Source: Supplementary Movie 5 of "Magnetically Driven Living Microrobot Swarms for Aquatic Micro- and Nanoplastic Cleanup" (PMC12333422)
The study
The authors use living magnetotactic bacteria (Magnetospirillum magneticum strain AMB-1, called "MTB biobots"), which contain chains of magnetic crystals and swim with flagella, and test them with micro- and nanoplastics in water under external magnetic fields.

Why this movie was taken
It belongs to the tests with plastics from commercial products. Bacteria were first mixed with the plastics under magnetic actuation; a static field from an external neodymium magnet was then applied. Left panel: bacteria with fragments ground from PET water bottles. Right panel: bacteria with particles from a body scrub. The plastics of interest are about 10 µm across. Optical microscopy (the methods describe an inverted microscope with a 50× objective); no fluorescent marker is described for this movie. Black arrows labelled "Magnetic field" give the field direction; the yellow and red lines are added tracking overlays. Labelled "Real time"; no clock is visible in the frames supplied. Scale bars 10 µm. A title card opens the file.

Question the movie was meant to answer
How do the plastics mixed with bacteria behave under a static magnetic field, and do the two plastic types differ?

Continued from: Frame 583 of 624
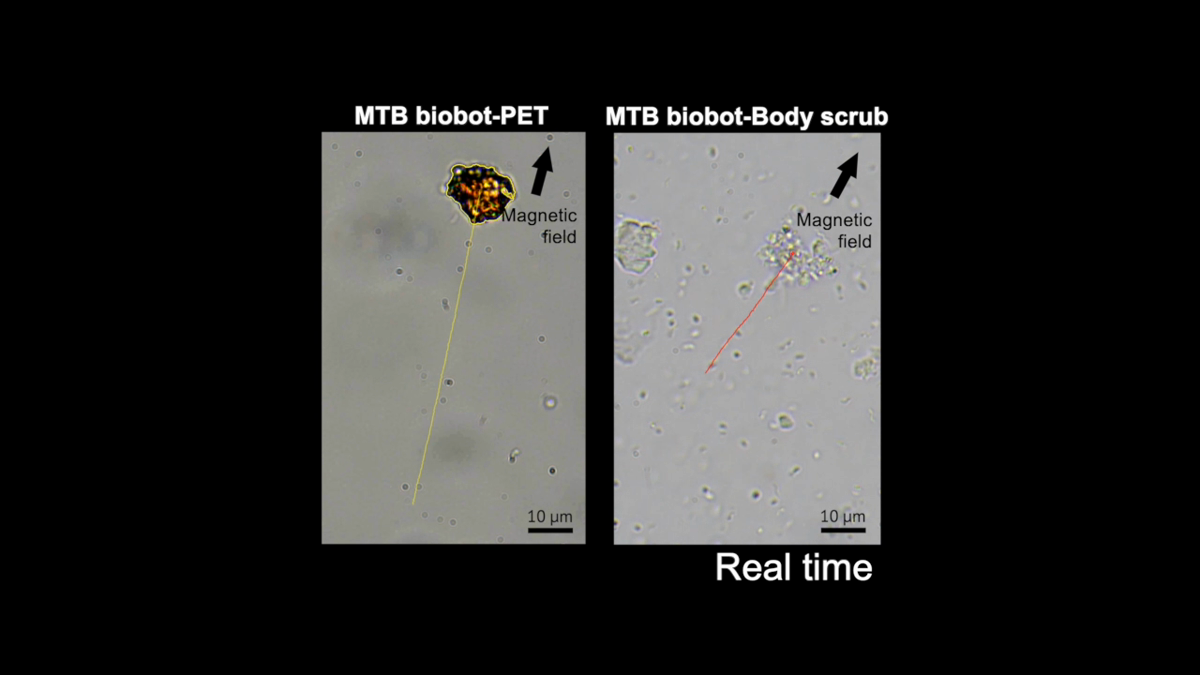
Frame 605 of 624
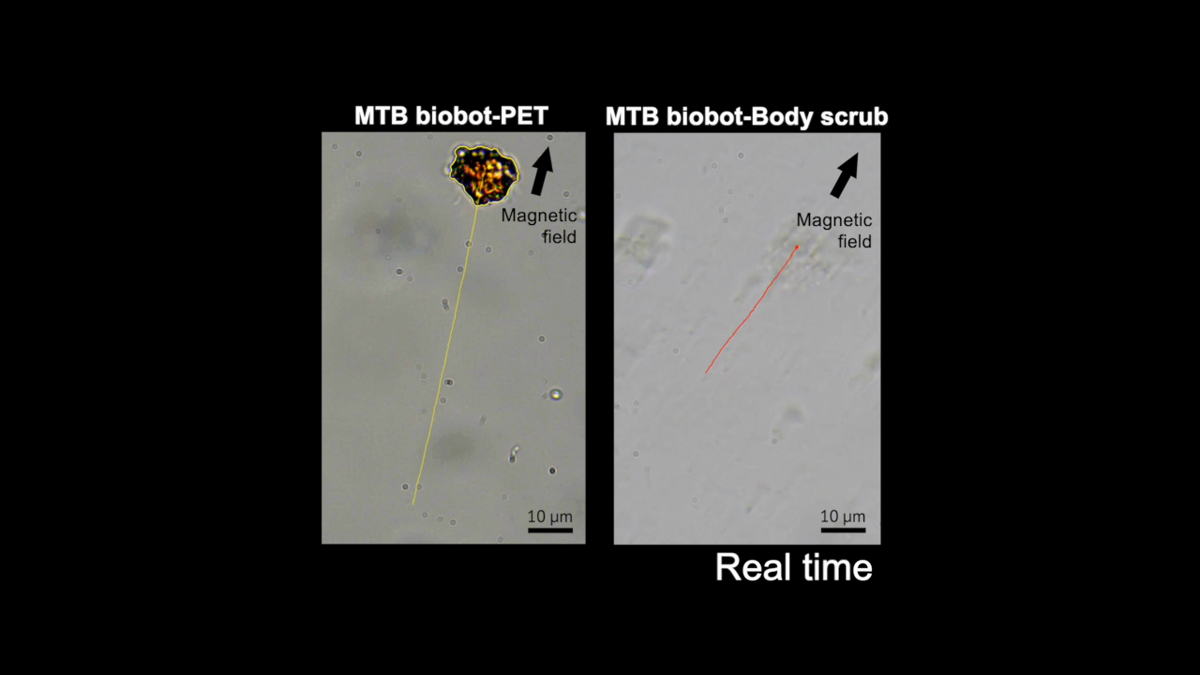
The bacteria-laden PET is still driven by a steady net force, advancing about 4 µm along its field (5-6 µm/s at an assumed 30 frames per second) without turning. The free round body behind it has now reversed. It moves about 2 µm in small steps, within some 20° of the field direction, slowing as it sharpens into focus. This continues the small backward step I had called near Brownian size, so that step now looks like the start of a real reversal. A pause followed by reversal fits AMB-1 switching swimming direction, although its round shape and slow pace still allow unsteady flow at another depth.

The scrub cluster advances nearly 2 µm, leaving its second trailing body behind, but at the end it and its stationary neighbours blur together. That is a shift of focus, not the cluster dispersing. A few specks stay sharp, so those probably lie in the optics. Since movement began, PET has covered about 78 µm and the scrub about 32 µm.

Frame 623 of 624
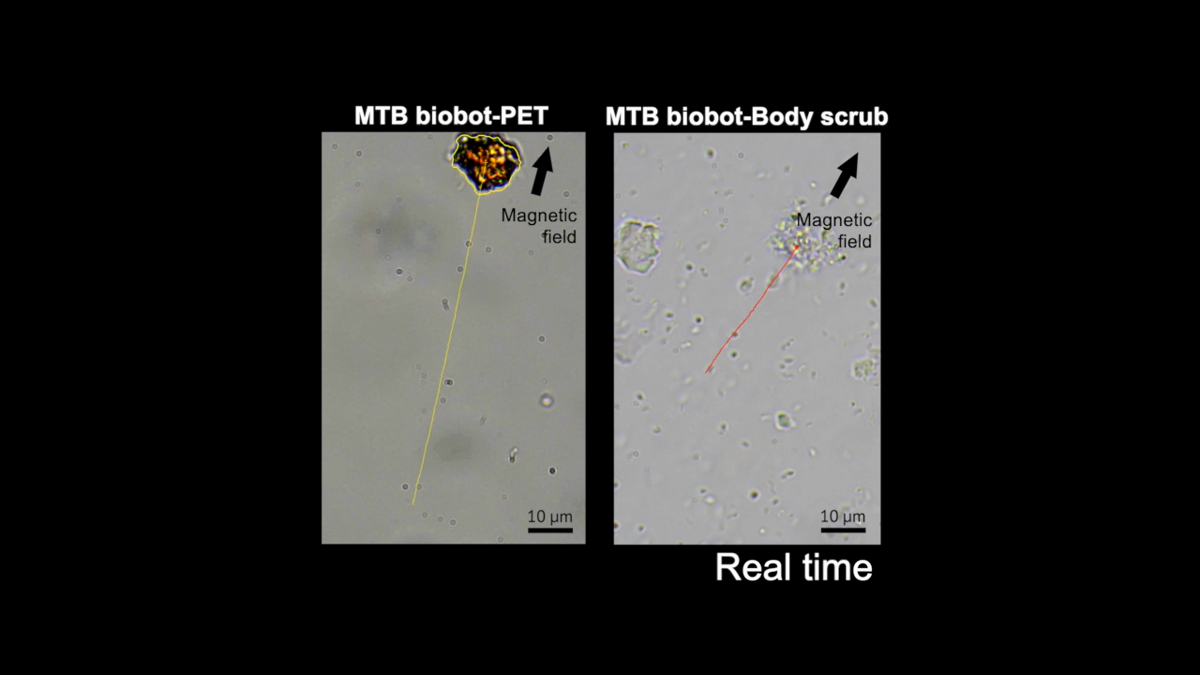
The bacteria-laden PET is still carried along its field, about 3.5 µm in this shorter interval, without turning. That keeps its speed near 6 µm/s, so the net force holds right up to where the fragment reaches the edge of view.

The free round body pauses, then turns back and travels about 3 µm while defocusing, some 40-50° off the anti-field direction. A strongly aligned swimmer should reverse along the field axis, so I leaned too far toward AMB-1 reversing; a passive particle jostled in unsteady flow is about equally likely.

The scrub cluster returns to focus, confirming that its blur was not dispersal. The drawn track stops lengthening, but the grains themselves have gone on by roughly 1.5 µm, so the cluster did not stall. The two bodies it lost stay behind it. Many small bodies reappear around it without being gathered in, so transport is selective or many are stuck.

Overall, both cargoes move along the field, PET about two and a half times as fast. The mostly opposite stream of free bodies in the scrub sample argues against simple drift there. Without visible propelling cells or a bacteria-free control, flagellar thrust and magnetic pull remain unseparated.

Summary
From other work, AMB-1's magnetosome chain turns the cell along a field while its flagella provide thrust. Bacteria attached to plastic could therefore push it along the field, and a magnet's gradient could also pull on their magnetosomes. Times below assume 30 frames per second.

After the title card, both samples are held on a still image until about 6.5 s (frames 91-193), and both cargoes then move at once. The PET fragment travels along its field at 5-6 µm/s to the end, turning by no more than about 1-2°. The scrub cluster follows at about 2.3 µm/s, roughly 7° off its field. Most of it holds together, but two grain-sized bodies drop behind its trailing edge (from about frames 449 and 575). By about 21 s (frame 623) PET has gone about 80 µm and the scrub a little over 30 µm. Drag dominates at this scale, so PET's steady speed implies a steady net force of roughly 1 pN if it is driven through still water. Around the scrub cluster, most free bodies that travel go roughly against the field, at about 6-10 µm/s. No propelling cell is resolved on either cargo.

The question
The movie answers this partly. Both tracked plastics move broadly along the field, PET almost straight and about two and a half times as fast as scrub; frames 219-623 show this, and frames 265, 389 and 515 are good samples. Larger clumps beside the scrub cluster barely move, so the response is not universal in that sample. The opposing stream makes it unlikely that the scrub cluster simply drifts.

The movie does not show why the cargoes differ. There is one tracked example of each, and bacterial load, shape, distance from the glass, opposing flow and local field could all vary. Without a bacteria-free or field-off control, swimming and gradient pull cannot be separated, and flow is not excluded for PET. It shows transport, but not final collection or efficiency.

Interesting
1. Free bodies around the scrub cluster travel mostly one way, opposite to the cargo. From other work, AMB-1 cells have no preferred polarity and swim both ways along the field (PMC10016748, PMC3861366), so a counter-current at another depth is more likely than backward swimming. I am confident of the direction, not the cause. Tracer beads followed at several depths, with live and killed cells, would tell.

2. PET keeps its orientation for about 14 s. Attached cells may push in balance, or their magnetosomes may lock it to the field, though uniform pull or flow would look similar. Confidence in the cause is low. Reversing field polarity could help: magnetically locked swimmers should turn the fragment and reverse its course, while gradient pull should stay directed toward the magnet.

3. The scrub cluster sheds two bodies from its rear, and the first still creeps along the field at under 1 µm/s. They may be grains with too few bacteria to keep up, or slower particles the cluster had overlapped. A wavy, AMB-1-like body stays at its leading flank for most of the run (frames 195-583), probably tethered or pushed. Labelled bacteria, counted per grain on non-stick glass, would test both.

4. A free round body near PET pauses, reverses and turns back (frames 537-623). It could be a swimmer switching direction, but its off-axis path makes a passive particle about equally likely. High-speed imaging with labelled membranes and flagella would distinguish them.

